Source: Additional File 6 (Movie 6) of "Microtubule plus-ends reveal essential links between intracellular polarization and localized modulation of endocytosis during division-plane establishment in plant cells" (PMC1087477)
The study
The authors film living tobacco BY-2 suspension cells carrying fluorescent microtubule markers, to follow endoplasmic microtubules (those running through the cytoplasm between nucleus and cell cortex), membrane traffic and the choice of division plane.

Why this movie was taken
It belongs to the part on cells preparing to divide (early G2-M transition), in which microtubules and endocytic vesicles are filmed together. Green is GFP-AtEB1, which marks growing microtubule plus ends as comet-like spots. Red is FM4-64, a dye applied to the cells for 5 min and washed out, used here to label endocytic vesicles. No drug is mentioned for this movie. A zoomed region is shown as three side-by-side panels, which appear to be green, red and merged. Confocal microscopy; stated real time 20 min, played 80 times faster. No clock or scale bar is visible in the two frames seen. The paper does not say what the bright oblique red band is. The text in the first frame is an author label.

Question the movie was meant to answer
How do the positions and movements of FM4-64-labelled vesicles relate to those of microtubule plus ends, including at the cell cortex?

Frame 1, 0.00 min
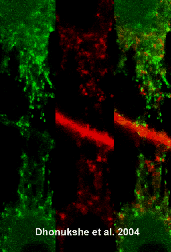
Two neighbouring BY-2 cells probably meet here at a cross wall. The FM4-64 band is best read as their two closely apposed plasma membranes, although the paper does not identify it. In each cell, a large, smooth GFP-AtEB1 region at the far end from this boundary is probably the nucleus, with unbound reporter inside; FM4-64 is excluded from it. Strands of cytoplasm cross the dark, probably vacuolar space and link each nucleus to the shared boundary.

Microtubules run through such strands. AtEB1 binds their growing plus ends, so each comet marks a tip that is polymerising rather than a whole microtubule. FM4-64 inserts into the plasma membrane and enters by endocytosis, so after a 5 min pulse the internal spots are mainly endosomes. The experiment asks whether these vesicles travel with growing tips and gather where the tips reach the cortex, as cells preparing to divide establish their division plane.

Both cells are already active: AtEB1 spots crowd around the nuclei, fill the strands and cluster at the boundary, while endosomes occupy the same strands. Most spots of the two markers lie side by side, with only some overlapping, so they share a route but are not shown to be attached. One frame cannot give direction. The side walls next to the nuclei, where a preprophase band would lie, are outside this view, so it cannot confirm the stage.

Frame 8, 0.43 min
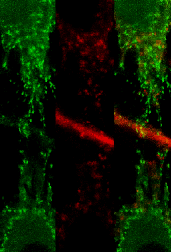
The growing microtubule tips have turned over while the routes they use have stayed in place. Both nuclei remain linked to the shared boundary by the same strands, yet almost every AtEB1 spot has a new position. This fits comets that last only while a tip polymerises. In the upper cell, spots now line up in beaded files running down to the boundary, where the AtEB1 cluster persists, so tips probably keep arriving near this cortex. In the lower cell, spots now trace the nuclear edge, consistent with the nuclear surface nucleating microtubules, as known in other BY-2 work, although a small focus shift could also expose this rim.

Endosomes have also rearranged within the strands, still mostly beside the comets rather than on them. Their weaker FM4-64 signal, like the thinner band, may reflect bleaching or focus rather than vesicle loss. The opening image is held for most of this interval, so neither speed nor direction can be read.

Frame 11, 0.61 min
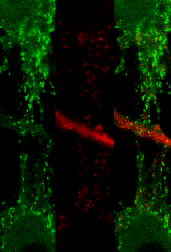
Endosomes now sit against the upper cell's cortex, close to where its microtubule plus ends reach the shared boundary. Two FM4-64 clumps stand out on that face of the membrane band, where only faint spots lay before: one beside the end of the main AtEB1 file, the other near the end of the neighbouring file. This is the closest link so far between vesicles and growing tips at the cortex, but it is proximity, not proof of transport. The clumps could have come down the strand, just budded from the plasma membrane, or drifted into focus.

The AtEB1 spots in these files are elongated along the strand, as expected for comets on tips growing along its axis. Images now change about every 5 s, and comets begin to shift step by step from each nucleus toward the shared boundary, so both cells probably grow their microtubules outward. The boundary AtEB1 cluster has become more diffuse, so its persistence is less certain than I suggested. In the lower cell, two comet files still line the strand edges, with few comets just below the boundary and most endosomes nearer the nucleus.

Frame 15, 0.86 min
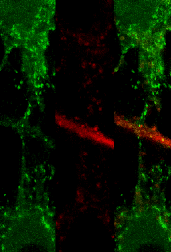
The cytoplasmic strands are themselves being remodelled, so the routes are less fixed than I said at 0.43 min. In the upper cell, the main strand narrows to a single file of AtEB1 comets that still reaches the boundary, while the neighbouring file no longer does; its arm now ends short, with endosomes near its tip. A side strand from the nuclear region draws out into a thin, continuous thread. In the lower cell, one comet file extends as a fine line up to the boundary, almost opposite the upper strand's foot, while the other breaks into scattered clusters. Plant strands are known to be shaped largely by actomyosin, with microtubules contributing before division; a small focus shift could mimic part of this.

Of the two cortical FM4-64 clumps, the one beside the main file has largely dispersed, while the other persists but smaller. Growing tips therefore still reach that site without a lasting vesicle cluster beside them, which weakens the case for stable accumulation there.

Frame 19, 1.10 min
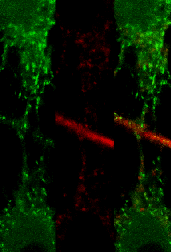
The upper cell is repopulating its second route to the boundary with growing microtubule tips. A faint thread first spans the gap below the shortened arm, then AtEB1 comets line up partway along it, with only sparse signal nearer the boundary. This order suggests that microtubules are growing into a surviving or re-formed strand, so the earlier loss of this file was temporary; a focus shift remains possible. The main file still reaches the cortex.

Endosomes do not follow the same course. They cluster at the arm's end, then become faint there as the comets line up, and the remaining cortical FM4-64 clump is lost, leaving that face of the membrane band smooth. In the lower cell, endosomes form a row along the main strand almost to the boundary, beside only a weak AtEB1 file. The outermost bright spot steps away from the membrane toward the nucleus, against the direction of comet growth, as expected for vesicles being internalised. The vesicles therefore share strands with growing tips but do not ride on them; whether they use actin or the sides of microtubules cannot be seen.

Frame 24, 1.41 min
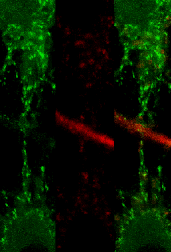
Growing microtubule tips are concentrating into one route on each side of the shared boundary. In the upper cell, the second comet file breaks up to a diffuse remnant, while comets on the main strand pass through a crossed arrangement into one denser file reaching the cortex. The repopulation I described at 1.10 min was therefore short-lived. The strands probably merged or one withdrew, though a focus shift could contribute.

In the lower cell, bright AtEB1 signal advances along the main strand from the nuclear side until it nearly reaches the boundary. Comets in both cells shift toward the boundary at each 5 s step, so plus ends grow from nucleus to cortex and would cross the gap in roughly a minute. No comparable inward stream is seen. In other work in this study, interphase cells show growth in both directions, whereas cells with a maturing preprophase band show mainly outward growth, so this pattern fits a cell preparing to divide.

Endosomes do not advance with this front. Their row breaks into a cluster partway down the strand and a few spots just below the membrane, with a gap that comets occupy. The cluster lies nearer the nucleus than the earlier row's outer end, again a shared strand but opposite movement.

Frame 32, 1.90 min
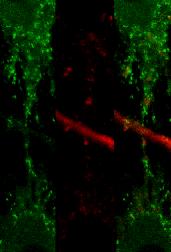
Endosomes enter the upper cell's main strand from the boundary side and then pause on it while growing microtubule tips keep passing. A small FM4-64 spot just above the boundary moves up the strand toward the nucleus, becomes a larger, compact clump a short way in, and then holds roughly its place while the AtEB1 comets around it change and still reach the cortex. It is probably several vesicles clustering, or one larger endosome. Moving inward and then staying put, while tips grow outward, argues against riding on growing ends, even though both markers are abundant together here. In the lower cell another FM4-64 spot likewise shifts from near the boundary toward the nucleus.

On the lower cell's side of the membrane band, two FM4-64 clumps appear late: one at the foot of its thinning comet strand, the other next to a renewed AtEB1 patch at the boundary. Cortical association is therefore recurrent though not lasting. With inward movement in both strands, local endocytosis is a likely source, but arrival along the strand or a focus shift remains possible. A side file of comets in the upper cell forms only briefly, leaving the main strand as the lasting route.

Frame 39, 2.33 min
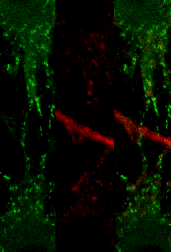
The upper cell is splitting its comet traffic from one main route into several. Its strand forks just above the boundary, and the newer branch fills with a bright, elongated AtEB1 streak, probably several tips growing along bundled microtubules. The original branch thins to sparse beads still reaching the boundary, while comets renew a third file alongside. The side file I called brief at 1.90 min was therefore probably the start of this fork. The lower cell also regains a second comet strand as its first becomes beaded.

The endosome clump lingers at the fork, then breaks into smaller spots there while the comet streak persists beyond it. This fits a pause where strands meet, with separate vesicle movement. Below the boundary, the FM4-64 clump at the strand's foot is lost. The other gives way to a diffuse wedge under the membrane band as its AtEB1 patch fades. The wedge could be cortical endosomes or tilted membrane entering focus, so it does not establish tip-driven delivery.

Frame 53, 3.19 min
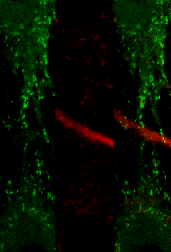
The upper cell is switching its microtubule growth between the two branches of its fork, so the original branch's thinning was temporary. The newer branch's AtEB1 streak first lengthens from the fork to just short of the boundary, more evidence that plus ends grow outward toward the cortex. That streak then shortens and fades as comets fill the original branch down to the membrane. By the end a finer comet file again reaches the boundary along the newer branch. Tips probably explore several strands in turn, though strand movement or focus could contribute.

Endosomes follow this only loosely. One FM4-64 spot sits at the fork; a spot then appears briefly near the streak's cortical end, but whether it is the same vesicle cannot be told. Others gather where a side strand bends, away from the boundary. In the lower cell, endosomes become sparse in the comet strands and remain mainly near the nucleus. The wedge under the membrane band disappears while upper-cell tips still reach the boundary, so there is no lasting cortical vesicle store.

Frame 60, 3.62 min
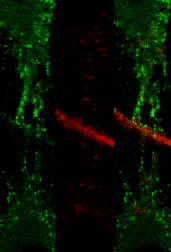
The upper cell now sends growing microtubule tips down both branches of its fork at once, so the switching I described at 3.19 min was not a strict alternation. The original branch's dense AtEB1 file first stops short of the boundary, then extends to it, again consistent with outward growth. The newer branch thickens from a fine file into a broad, beaded one. AtEB1 also appears along the membrane band, briefly as a thin line and later as patches near the branch feet. Some tips may turn and grow along the cortex, or cortical microtubules may be entering focus.

Endosomes briefly line the original branch almost to the membrane, with another beside the newer branch, while comets fill both. These cortical-end spots then fade, leaving a clump near the fork although comets remain dense. The strands therefore probably admit vesicles and tips together, without holding vesicles at the cortex. In the lower cell, two comet strands brighten and then thin, while an endosome clump appears nearer the nucleus and disperses.

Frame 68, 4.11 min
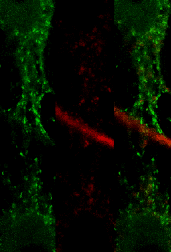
The upper cell is shifting its tip traffic to the newer branch as its strand network reconnects. AtEB1 comets first fill both branches, then those on the newer branch draw into a slender, curved file that reaches the boundary, while the original branch splays into scattered spots. A side strand from the nuclear region meanwhile lengthens, bends inward and briefly forms an almost continuous comet line with the newer branch. The strands probably touched or fused, giving tips a second way in, though focus could contribute.

One FM4-64 clump sits at the original branch's foot only while comets are dense there, then disperses as they thin. Another stays at the side strand's bend while comets around it change, and a third lies at the new junction by the end. Endosomes thus again favour bends and forks, probably pausing there.

In the lower cell, comet files break into separate spots, endosomes gather partway along the strand, and an FM4-64 clump reappears under the membrane without a dense comet file, so cortical vesicles need not accompany concentrated tip arrival.

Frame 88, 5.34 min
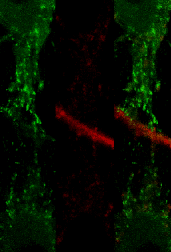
The upper cell keeps one strand supplied with growing tips while the strands around it join, separate and spread. The side strand first merges with the newer branch just above the fork, where AtEB1 becomes dense, then separates and ends short of the boundary, so the second entry I proposed at 4.11 min was temporary. The newer branch thins to a straight comet file and then a beaded, kinked one that still reaches the membrane. The original branch fans out toward the membrane band, so its tips probably reach a broader stretch of cortex, though a focus shift could contribute.

Endosomes cluster at the fork during the merger, then shift slowly up the main strand toward the nucleus and fade, while comets continue to grow past them toward the boundary. This is movement against the tips, at only a small fraction of their speed. A later FM4-64 spot sits beside AtEB1 at the side strand's free end, a close but unproven association.

In the lower cell, the submembrane clump disappears. A comet file briefly extends toward the boundary and breaks up; a faint strand carrying both markers appears later just below the membrane, without dense vesicle accumulation.

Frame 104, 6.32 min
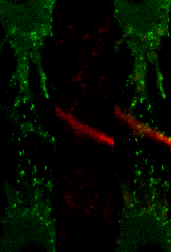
The upper cell is losing its continuous comet route to the boundary while a side strand takes up growing tips. The newer branch, which I called steadily supplied at 5.34 min, first straightens, then breaks into a fan of AtEB1 spots. By the end, the main strand is narrow and splits into short ends above the membrane, with isolated comets and diffuse AtEB1 along the band beyond. The strands probably thinned or left focus.

In the side strand, bright AtEB1 appears partway down, then extends outward in steps, still stopping short of the boundary, as plus ends growing away from the nucleus. The endosome at its free end stands out early but fades before this advance, so it did not ride the comet front. Other endosomes remain within the main strand, where some drift slowly toward the nucleus, opposite to the comets.

In the lower cell, a wavy comet file forms briefly along one flank, then separate, elongated comets spread toward the boundary. Endosomes stay mostly nearer the nucleus, again uncoupled from tip growth.

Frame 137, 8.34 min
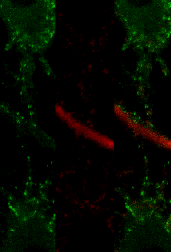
The upper cell rebuilds its route to the boundary, then thins it again, so the loss I described at 6.32 min was temporary. AtEB1 comets first fan out below the main strand, then gather into a dense file down one branch to the membrane. This file breaks into sparse comets, with other AtEB1 spots left along the boundary. The side strand's comet file also lengthens, then becomes a short stub. Tips probably reach the cortex through strands that merge and withdraw, though dimming or a focus shift could contribute.

Endosomes join this route only at times: one FM4-64 spot appears at the fork and another near the strand's foot while the file is dense. Later spots sit near the cortex beside few comets, so their presence does not scale with tip abundance.

In the lower cell, a fine comet file twice spans most of the gap to the boundary, then shortens. AtEB1 finally concentrates in streaks near the nuclear edge, where endosomes also gather, consistent with continued microtubule growth around the nucleus.

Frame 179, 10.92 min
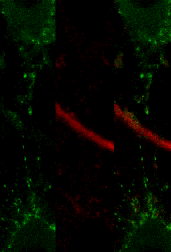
Both cells let their comet routes to the boundary run empty and then refill them. In the upper cell, the main strand's AtEB1 comets come to end in a taper well short of the membrane. The lower cell's comet file first spans the gap, then shrinks to a dense stub near the nucleus. The comets themselves keep moving outward, so the routes empty because fewer tips grow that far, not because growing tips turn back; shrinking microtubules would be invisible to AtEB1. Comets then return on both sides as beaded files, again from the nuclear side, though a focus shift could contribute.

Endosomes travel the other way. In the upper cell, an FM4-64 spot starts close to the boundary and moves steadily up the nearly empty strand toward the nucleus for about a minute, at roughly a quarter of the comets' speed. This is the clearest inward passage so far and fits an internalised vesicle moving away from the cortex. In the lower cell most displaced endosomes also move inward, although one shifts toward the boundary.

While the lower cell's comet file is short, FM4-64 spots still line its route up to a small bulge under the membrane band. The strand therefore probably persisted without many growing tips, so some comet losses I attributed to withdrawing strands may have been pauses in microtubule growth. A larger FM4-64 wedge appears elsewhere under the band but soon disappears, so it is no lasting cortical store.

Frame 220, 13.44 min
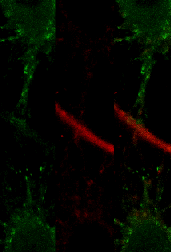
The upper cell restores a single dense route for growing microtubule tips to the boundary. Its scattered AtEB1 comets first gather into closely spaced parallel files that end short of the membrane. The files then draw into one slender strand that reaches the boundary and splits at its foot, as outward growth continues with bundling or strand merger, though focus could contribute. Short comet-bearing strands also extend sideways from the nuclear edge, so tips are not directed only toward this wall.

The lower cell does not follow suit. Its two files collapse into a broad stub, which narrows and shortens before a fine file with scattered comets regrows, still short of the boundary. The two cells' tip traffic is therefore not tightly coordinated.

Endosomes remain sparse along the upper cell's dense strand; one that can be followed there moves toward the nucleus while the comets around it grow toward the boundary. Others gather near the lower nucleus. Late on, a tapered FM4-64 projection appears under the membrane band, roughly opposite the upper strand's foot, with no dense comet file reaching it. It could be a membrane-rich strand or endosomes, and tip-driven delivery is again not required.

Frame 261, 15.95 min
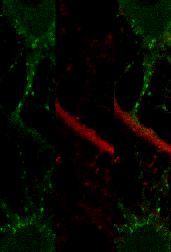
The upper cell keeps its single main route to the boundary through a brief thinning. Its AtEB1 file loses density and narrows to a slender line ending just short of the membrane, then refills from the nuclear side. By the end it reaches the boundary as a continuous strand whose foot spreads into diffuse AtEB1 along the membrane band. This smooth signal is probably mostly unbound reporter in the cytoplasm under the membrane: in the study's oryzalin movie, a similar boundary glow remains after the comets are lost. Some arriving tips may still turn along the cortex, but the glow does not show it.

In the lower cell, comets scattered close to the boundary give way to short streaks near the nucleus. Sparse beaded files then extend outward again while AtEB1 stays dense at the nuclear edge.

The FM4-64 projection noted at 13.44 min vanishes early, so it was no stable cortical store. Later, endosomes stand out from the lower nucleus almost to the membrane, where comets are sparse, while few lie in the upper cell's dense main strand. Spots also brighten near the upper nucleus and in a thin side strand, so focus may explain part of this; still, vesicle abundance does not follow tip abundance.

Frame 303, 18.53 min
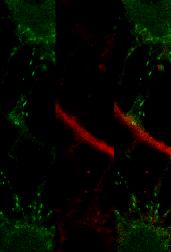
The upper cell keeps a cortical foothold for growing microtubule tips while the strand supplying it thins. The strand's foot broadens into a wedge of cytoplasm against the boundary, where AtEB1 persists as clusters and diffuse signal. Above it, the dense comet file becomes beaded and then only separate, elongated comets, which still move toward the boundary. Tips therefore continue to arrive, while the smooth part of the wedge signal is probably unbound reporter, and the strand may have left focus. A curved side strand briefly carries a longer comet file.

In the lower cell, one long, straight AtEB1 line nearly reaches the boundary, then disappears. Comets later radiate from the nuclear edge, again growing outward. Endosomes here move against them: FM4-64 spots partway down the cell shift toward the nucleus over about a minute. FM4-64 spots brighten across both cells for part of this interval and then weaken, so a focus change probably adds to their apparent number.

Endosomes do not build up with AtEB1 at the upper foot: a small two-marker bulge beside it is soon lost. Later, isolated FM4-64 spots lie away from dense comet files, while a thin lower-cell strand carries FM4-64 toward the membrane with few comets, so sustained tip presence does not require, or create, a vesicle store.

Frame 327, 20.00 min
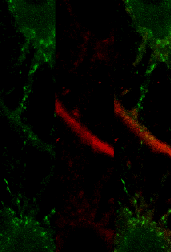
The lower cell sends another burst of growing microtubule tips from the nucleus toward the boundary. Scattered AtEB1 spots give way to a long comet file rooted at the nuclear edge. Its leading end advances toward the boundary, then the nuclear side empties while a distal group lies closer to the membrane, and a fresh short streak follows. Comets step outward through this sequence, so the wave is microtubule growth and not only strand movement or refocusing. A second strand fills and fades over a similar period.

The upper cell's sparse comets regroup into one beaded file reaching the boundary, with diffuse AtEB1 along the cortex beyond.

Endosomes briefly lie beside the lower file's distal comets, but none visibly travels with them. An FM4-64 clump now appears at the upper strand's foot, so the lack of buildup I noted at 18.53 min was temporary. Vesicles and tips thus meet repeatedly at the cortex, but stable attachment is not shown. The side cortex beside the nuclei stays outside the view, so a preprophase band could not be seen even if present.

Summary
In these two neighbouring BY-2 cells, cytoplasmic strands link each probable nucleus to the shared boundary. They carry two opposed movements: microtubule plus ends (AtEB1 comets) grow outward from the nucleus, while FM4-64-labelled endosomes mostly stay put or shift slowly inward.

Outward comet growth dominates in both cells throughout the 20 min, with no detectable inward stream. A comet would cross from nucleus to boundary in about 1 to 1.3 min; without a scale bar, speed in µm is unknown. The routes themselves change. At 0.00 min the strands are broad and crowded; by 1.41 min tips concentrate in one main file on each side. The upper strand forks by 2.33 min, and both branches carry comets at 3.62 min. Routes empty and refill between 6.32 and 10.92 min. From 13.44 min the upper cell mostly uses one slender strand, which thins at 18.53 min and is beaded again at 20.00 min.

In this study's other movies, interphase cells grow microtubules in both directions, but cells with a maturing preprophase band grow them mainly outward. The pattern here therefore fits cells preparing to divide. The band itself would lie on side cortex outside this view, so the stage is not confirmed. Dimming and focus shifts limit comparisons of brightness over time.

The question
Endosomes and plus ends share strands and sometimes meet at the cortex, but they move separately. Of the 28 endosomes whose positions shifted clearly, 22 moved toward the nucleus and 6 toward the boundary, at less than a tenth to about half of comet speed. The clearest inward passage, in the upper cell from 8.5 to 9.4 min, starts near the boundary in a strand with few comets; another, at 1.6 to 1.9 min, passes up a strand full of outgoing comets and then pauses. The two cells' inward directions are opposite in the image, so stage drift cannot explain them.

Endosomes are thus not generally carried by growing tips, although a few brief rides cannot be excluded. Cortical FM4-64 clumps near comet files (0.61, 20.00 min) are transient, and others appear without dense comets (4.11, 13.44 min). The likely link is a shared route: microtubules growing out to the cortex, vesicles coming in. The authors' oryzalin movie is captioned as disrupting these internalisation routes. Plant post-Golgi organelles are thought to move mainly on actin, but a subpopulation of the trans-Golgi network depends on microtubules (PMC6294250), so the track used here is open.

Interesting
1. The shared boundary is nearly straight until 3.62 min, bows toward the lower cell by about 5 min, relaxes partly near 13 min and is most bowed at 20.00 min. A turgor difference could bend a thin cross wall, but tilt or drift could mimic this. Confidence in the cause is low. Z-stacks during mild osmotic shifts would test it.

2. Diffuse AtEB1 persists along the boundary, mainly beside the upper cell. It is probably mostly unbound reporter in cortical cytoplasm, because a similar glow survives in the oryzalin movie after comets are lost; dye bleed-through is also possible. Confidence is moderate. Only discrete spots and lines there, as just after 3.19 min, are candidates for tips growing along the cortex. Cells without dye, imaged with a microtubule-lattice marker, would separate these.

3. Endosomes repeatedly linger at strand forks and bends (2.33 and 4.11 min), interrupting inward movement. Junctions may slow transport where tracks meet. Confidence is moderate for the pattern and low for the mechanism. Fast tracking with actin and microtubule-lattice markers, followed by latrunculin or oryzalin, would show which filaments matter.

